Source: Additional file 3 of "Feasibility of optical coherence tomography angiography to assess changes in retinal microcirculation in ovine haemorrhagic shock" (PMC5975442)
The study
The authors bleed five healthy, anaesthetised, ventilated sheep in steps (3 × 10 ml per kg body weight, 30 min recovery after each step), then resuscitate them with hydroxyethyl starch solution. They image the retina of one eye by OCT angiography and film the conjunctiva of the other eye, which received no pupil-dilating drops.

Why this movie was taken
It is the representative conjunctival video at the haemorrhagic shock time point, after the third blood withdrawal; companion files show baseline and resuscitation. It was taken with a handheld-type incident dark-field video microscope (CytoCam). There is no added dye: haemoglobin absorbs the light, so blood in vessels looks dark on a pale background. Single greyscale panel with black side borders; the file opens with a non-image frame. Original recordings were 5 s each; whether this file plays in real time or includes repeats is not stated. No clock or scale bar is seen; the analysis concerned vessels under 20 µm.

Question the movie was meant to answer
What do the conjunctival vessels and the blood flow within them look like at this time point?

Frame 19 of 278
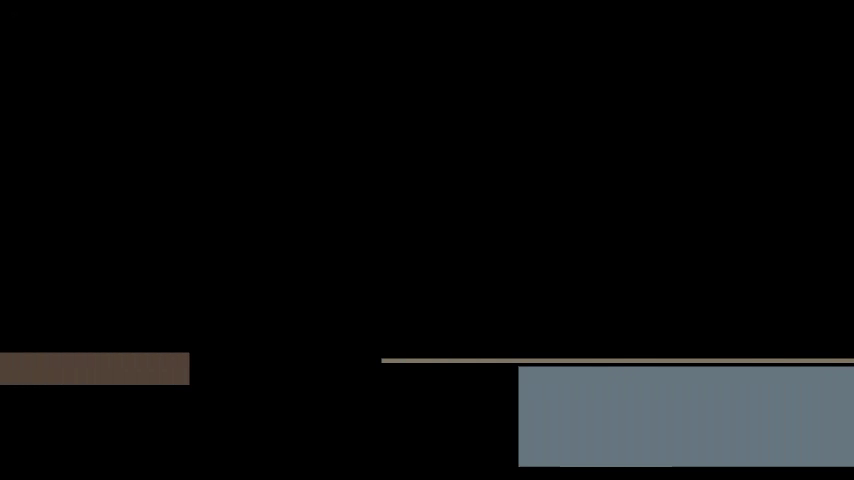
The bulbar or palpebral conjunctiva is a thin, transparent mucosa over a loose stroma, and its arterioles, capillaries and venules lie shallow enough to be filmed through the epithelium. Arterioles set how much blood enters through smooth muscle tone, capillaries exchange oxygen with the tissue, and venules collect the outflow. Haemoglobin supplies the contrast, so the movie can report only vessels that contain red cells; a vessel carrying plasma alone would drop out of view, and the endothelium and muscle are seen only indirectly.

This sheep has lost about 30 ml of blood per kg in three steps, perhaps close to half its blood volume. In haemorrhage generally, falling cardiac filling unloads the baroreceptors, and sympathetic nerves, catecholamines, angiotensin II and vasopressin constrict arterioles in less vital beds, while fluid drawn in from the tissue dilutes the remaining red cells. The conjunctiva, fed by ophthalmic artery branches in many mammals, may share in this, so the test is whether its small vessels stay filled and whether flow is continuous, sluggish, intermittent or stopped.

The state of this bed cannot yet be read: this opening frame is a non-image title graphic containing no tissue, so its emptiness is not evidence of lost perfusion.

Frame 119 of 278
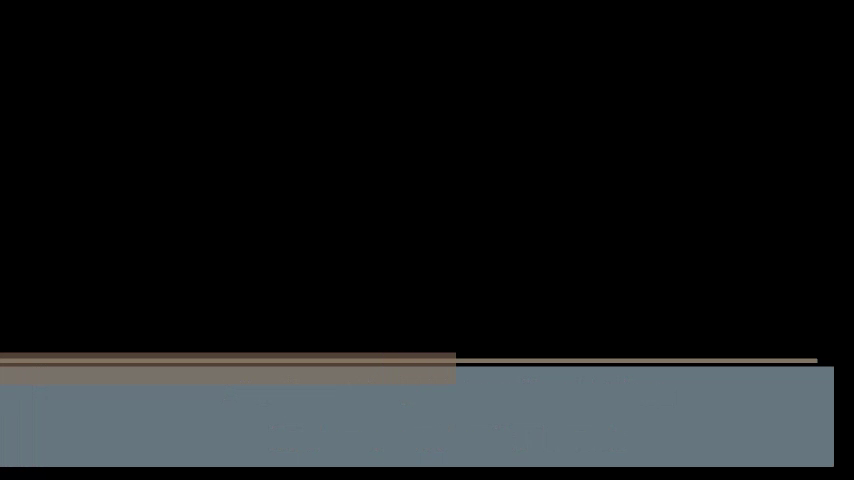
The conjunctival bed is still not on view, so nothing can yet be said about its vessels or flow: through this interval the film shows only its title, which names the subject as conjunctival microcirculation in haemorrhagic shock and is now clearing. The title confirms the sampling point but is no measure of how severe the shock is.

When tissue appears, two kinds of loss should be kept apart. If arterioles have constricted hard or driving pressure has fallen, red cells would probably slow, pause or stop inside vessels that remain dark. If red cells are few, or are steered away at branch points, some capillaries would carry mostly plasma and fade from view although still open. Because this clip holds one time point, a sparse network could be called a loss only against a baseline recording of the same vessels.

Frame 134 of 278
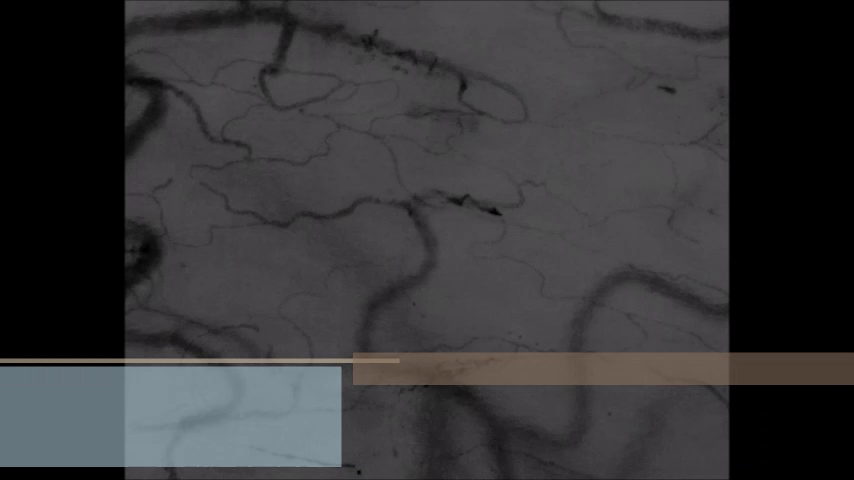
The conjunctival bed is now in view, and at this stage of shock it still holds red cells at every vessel size. Wide, tortuous trunks, some blurred because they lie deeper in the stroma, connect with narrower branches, and hair-thin capillaries wind between them. In the centre, a thin wavy vessel widens into a trunk, as a venule would when collecting tributaries, though only flow direction can separate it from an arteriole. The vessels emerge together with the pale tissue, so this is a video fade-in, not reperfusion.

Capillaries are few and widely spaced, some faint or broken along their length. Gaps in the red-cell column or plasma-filled segments could produce that, but so could vessels dipping out of focus, and conjunctiva is often sparsely supplied. Filling does not prove flow: stalled blood would look equally dark, and red-cell movement cannot yet be followed. The jagged black patches beside some vessels are probably melanin rather than leaked blood, because they are blacker and sharper-edged than any blood-filled vessel nearby.

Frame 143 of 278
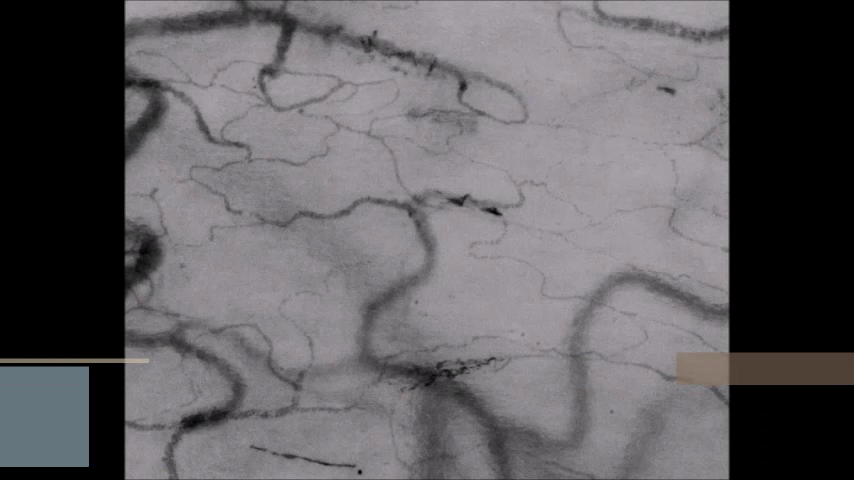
Red cells are moving through at least some narrow conjunctival vessels, but as separate trains rather than an unbroken stream. In the curved branch beside the lower-left trunk, the leading end of a dark column advances stepwise around the bend toward its junction with the beaded vessel below, filling a stretch that had looked empty. A pale gap also appears to travel along the thin wavy vessel toward the central trunk, with cells ahead of and behind it. This inflow supports reading that trunk as a collecting venule.

These moving gaps are probably plasma between red-cell trains, so some broken vessels noted earlier are open, not simply out of focus. Fewer red cells after fluid shifts, uneven sharing of cells at branch points and weak driving pressure could all lengthen such gaps, though healthy capillaries show them too. The wide trunks stay filled, but their flow cannot be resolved. General brightening is the fade-in, and uncertain playback speed prevents a velocity estimate.

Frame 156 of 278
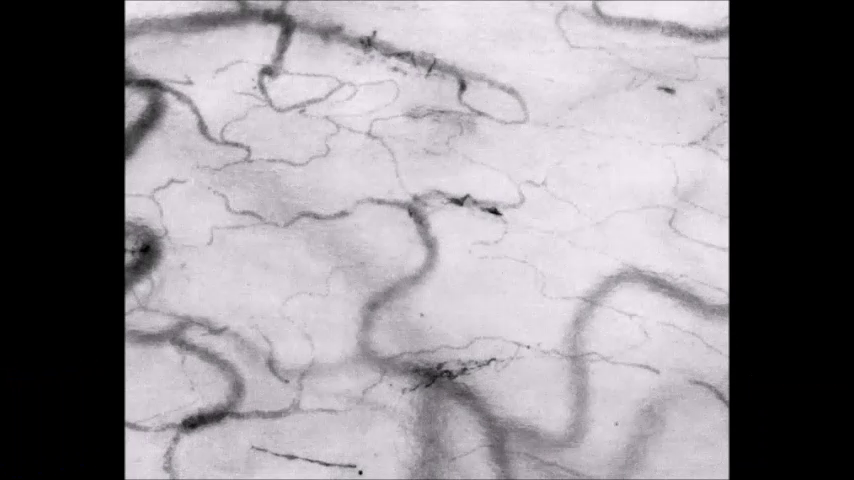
Red cells are streaming through the fine conjunctival vessels in separate trains, so this bed is intermittently filled rather than stopped. In the thin wavy vessel, several sharp-ended pale gaps travel one after another toward the central trunk. A longer gap slides along the fine vessel that crosses the arched trunk near the far edge, with the column behind it advancing and the cells ahead moving out of the field. In the capillary beside the dark loop, a train of red cells climbs to the upstream bend of the wavy vessel, so this capillary feeds it.

The curved branch passes a gap in the same way: a blunt column end moves around its arc, and a pale stretch then separates it from the junction reached earlier. Because the gaps move in a fixed direction while neighbouring tissue stays sharp, they are probably plasma between cell trains in open vessels, not loss of focus.

The wider trunks remain filled with no clear change in calibre, so nothing here shows active constriction. The jagged patches stay fixed, as expected of melanin. The straight, beaded line near the lower edge is equally unchanging, so it could be pigment or a stalled red-cell column.

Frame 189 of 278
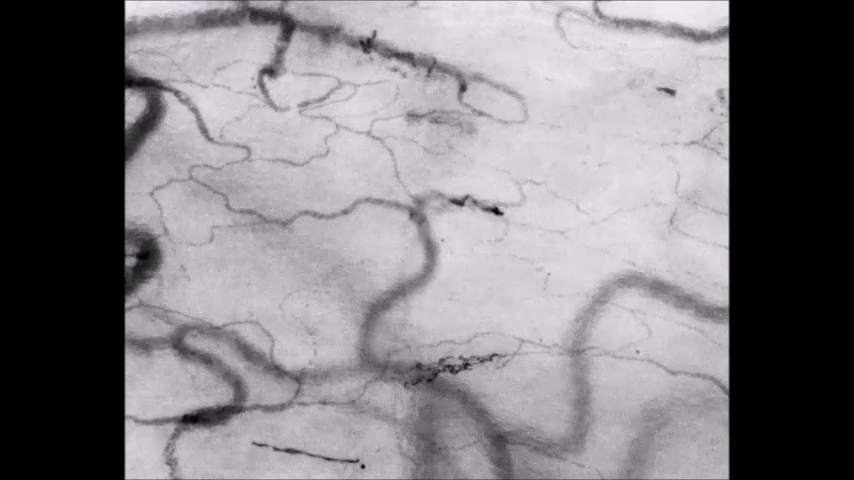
The fine conjunctival vessels shift from broken trains of red cells to nearly unbroken columns, and the blood keeps moving. In the thin wavy vessel, a blunt column end advances along the upstream bend while pale gaps still separate the cells ahead; each gap is carried into the central trunk and no new one follows, so the line becomes continuous. Faint texture still streams along it at about the same speed, so this is not a packed, stalled column. The curved branch likewise fills through to its junction with the beaded vessel, and the long gap in the fine vessel crossing the arched trunk leaves the field.

More red cells are probably reaching these branches, through a brief rise in driving pressure, relaxation upstream or a changed split at branch points. Streaks in the first part of the central trunk run away from the wavy vessel at roughly a third of its speed. Slowing on entry to a wider channel, in this direction, is what a collecting venule would show.

Filling is not uniform: a gap now sits in the small upper loop and slides slowly toward the stem that joins the upper trunk, and some hair-thin capillaries remain faint. The broad oblique limb beside the lower-left trunk darkens gradually, but the pigment also shifts against the vessels beneath it, so tissue or focus movement may explain this as well as filling.

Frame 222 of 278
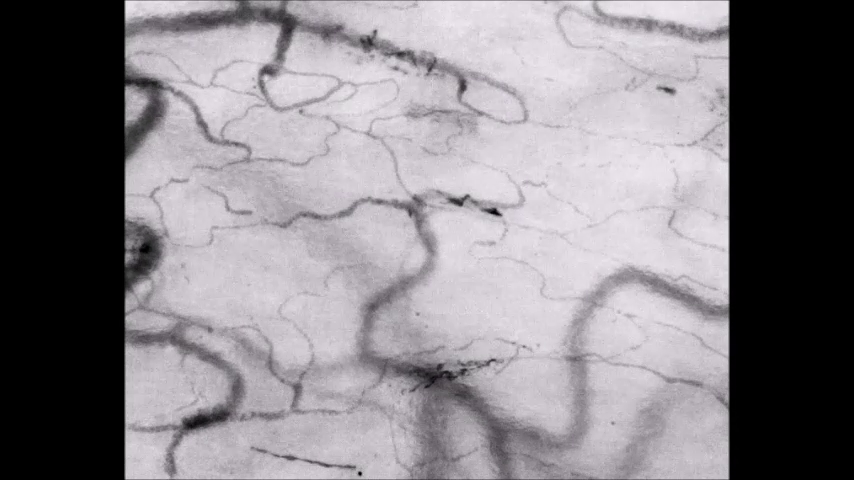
Two capillary paths first reveal where their red cells come from. The step-shaped loop beside the wavy vessel empties at its lower corner, next to the dark loop; a fresh column then enters there and divides, one arm climbing to the upstream bend, the other filling the step, until both reach the wavy vessel. The loop is therefore supplied by a deeper vessel at that corner and drains into the wavy vessel. In the capillary that meets the top of the central trunk, a gap opens at the trunk end and runs upward, and a short train of cells follows. Its blood flows away from that junction, so it is not a tributary of the trunk; it may be fed by blood turning off there or by the vessel along the pigment.

The clip then jumps back to its first tissue frame, just after frame 201. The oblique limb pales, the upper loop is whole although its gap had not yet reached the stem, and the frames that follow match those seen during the fade-in. These are restart effects, not a new loss of red cells or a recruitment of capillaries. The opening moments, dim before, now show clearly a gap moving along the wavy vessel toward the central trunk, and a winding capillary carrying cells toward the curved branch's junction. The wide trunks stay filled without clear constriction.

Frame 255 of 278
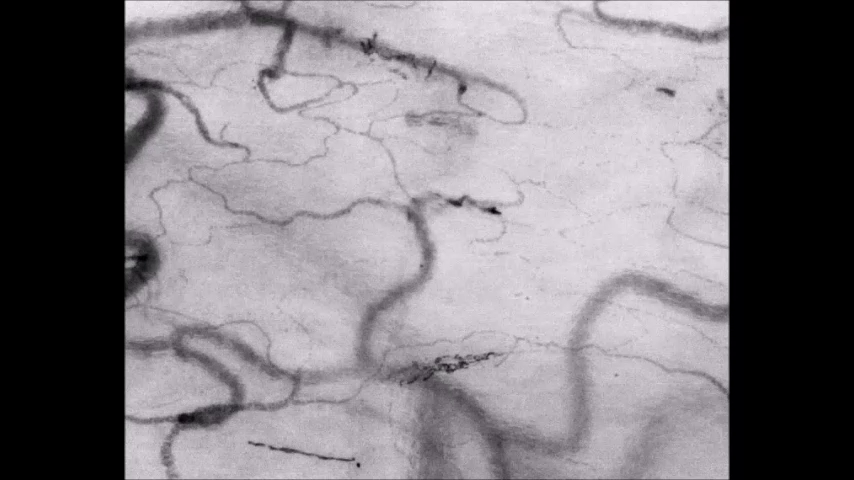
The fine conjunctival vessels pass again from separate red-cell trains to almost unbroken columns, but this is the same blood filmed once: the frames match those of the first showing one for one. The closing of the gaps in the wavy vessel and the curved branch is therefore a single event, not a rhythm of flow.

Seen a second time, the routes are clearer. Cells that climb the loop's outer limb divide at the upstream bend: some turn into the wavy vessel and on to the central trunk, others move along the upper branch toward the wide vessel near the edge. At such a fork, red cells probably share unequally with plasma, which could send trains and gaps down each path. Around the lower-left trunk the streams converge instead: the curved branch, the winding capillary and the fine link from the pigment all carry cells to the same junction, and the beaded vessel takes them on to the trunk. That trunk therefore probably also collects blood.

The oblique limb darkens gradually, starting before the pigment's outline clearly changes, so filling may contribute alongside tissue or focus movement. The winding capillary fades meanwhile, which could be red-cell emptying or focus loss, not proven closure. The wide trunks show no clear constriction.

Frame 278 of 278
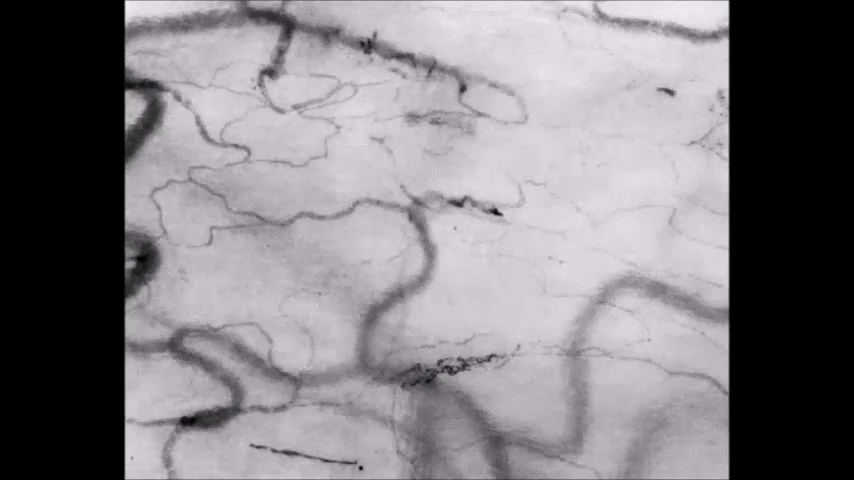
The conjunctival capillaries end the film filling unevenly, in a second showing of the last moments before the restart. The step-shaped loop is faint and interrupted at first; a column then enters at its lower corner, collects at the step, and the loop is finally continuous. Cells reach it from beside the dark loop and leave into the wavy vessel at both ends, so it is an already open feeder that receives cells at intervals, not a bypass leaving the wavy vessel. The wavy vessel itself stays largely filled to the central trunk and keeps moving.

Meanwhile the capillary that meets the top of the central trunk empties from its trunk end upward, with one short train of cells passing along it, so its missing stretch is a long moving gap rather than a closure. The gap in the small upper loop creeps toward its stem without reaching it. The fine link between the curved branch's junction and the pigment is broken in places, and the winding capillary stays faint, though passing cells can be followed in it.

The wide trunks stay filled without clear narrowing. This bed is therefore perfused but patchy. Whether shock caused the patchiness cannot be told from these vessels alone, which were not shown before the bleeding.

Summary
Conjunctival arterioles, capillaries and venules deliver and collect blood, and haemoglobin makes only vessels containing red cells visible. In haemorrhage generally, sympathetic and hormonal constriction and haemodilution can reduce the red cells reaching such beds.

Only title graphics are shown until tissue fades in from about frame 126. The tissue film is one sequence of 77 frames shown twice, restarting just after frame 201, so apparent cycles of flow are not real. Wide trunks stay filled without clear narrowing. Until about frame 170, fine vessels carry red-cell trains divided by moving gaps, probably plasma; by frame 189 the wavy vessel and curved branch are nearly continuous and still flowing. Red cells run from the wavy vessel into the central trunk, where they slow to roughly a third of the speed, so that trunk is probably a collecting venule. Between frames 193 and 201, a loop beside the wavy vessel refills from a deeper feeder, while the capillary at the top of the trunk empties upward, away from it.

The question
The movie answers partly. At this shock time point the conjunctiva still holds a branching network with filled wide trunks and sparse, unevenly filled fine vessels. Flow persists and keeps its direction in the fine vessels that can be followed; it is intermittent in several, and no bed-wide stop is seen. Flow is resolved in the first part of the central trunk, but not in the other wide trunks. The absence of a scale bar and uncertain playback prevent absolute velocities.

The movie alone cannot show that shock lowered vessel density, narrowed arterioles or slowed flow. The baseline and resuscitation films show different patches of conjunctiva, and a fine vessel at baseline also shows passing gaps (near its frame 200), so gaps alone do not mark shock. In ten sheep bled by the same protocol, manual analysis found unchanged total vessel density but a fall in perfused vessels from about 86% to 63%; haemoglobin fell only from 8.6 to 8.0 g/dL (PMC5116019). Uneven perfusion of a preserved network is compatible with this film.

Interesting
1. Neighbouring fine vessels fill out of step: while the loop beside the wavy vessel fills (frames 193–201), the capillary at the top of the central trunk loses its cells. Red cells may be sharing unequally at branch points, or local tone may differ. The mismatch is fairly certain, its cause is not. Longer raw recordings with labelled plasma and red cells would separate plasma flow from closure.

2. The loop is fed at its lower corner and drains into the wavy vessel by two arms, and cells reaching the upstream bend divide again between the wavy vessel and an upper branch. Such forks probably help create the trains and gaps. The direction is fairly certain; the feeder lies too deep to identify. Recordings at fixed, deeper focus before and after bleeding would test whether its supply falls.

3. Jagged dark patches lie along several vessels, and a straight beaded line near the lower edge never visibly moves along its length. The patches are probably melanin, perhaps in perivascular melanocytes; the line could be pigment or stalled red cells. Multi-wavelength imaging would separate melanin from haemoglobin, and histology would identify the cells.

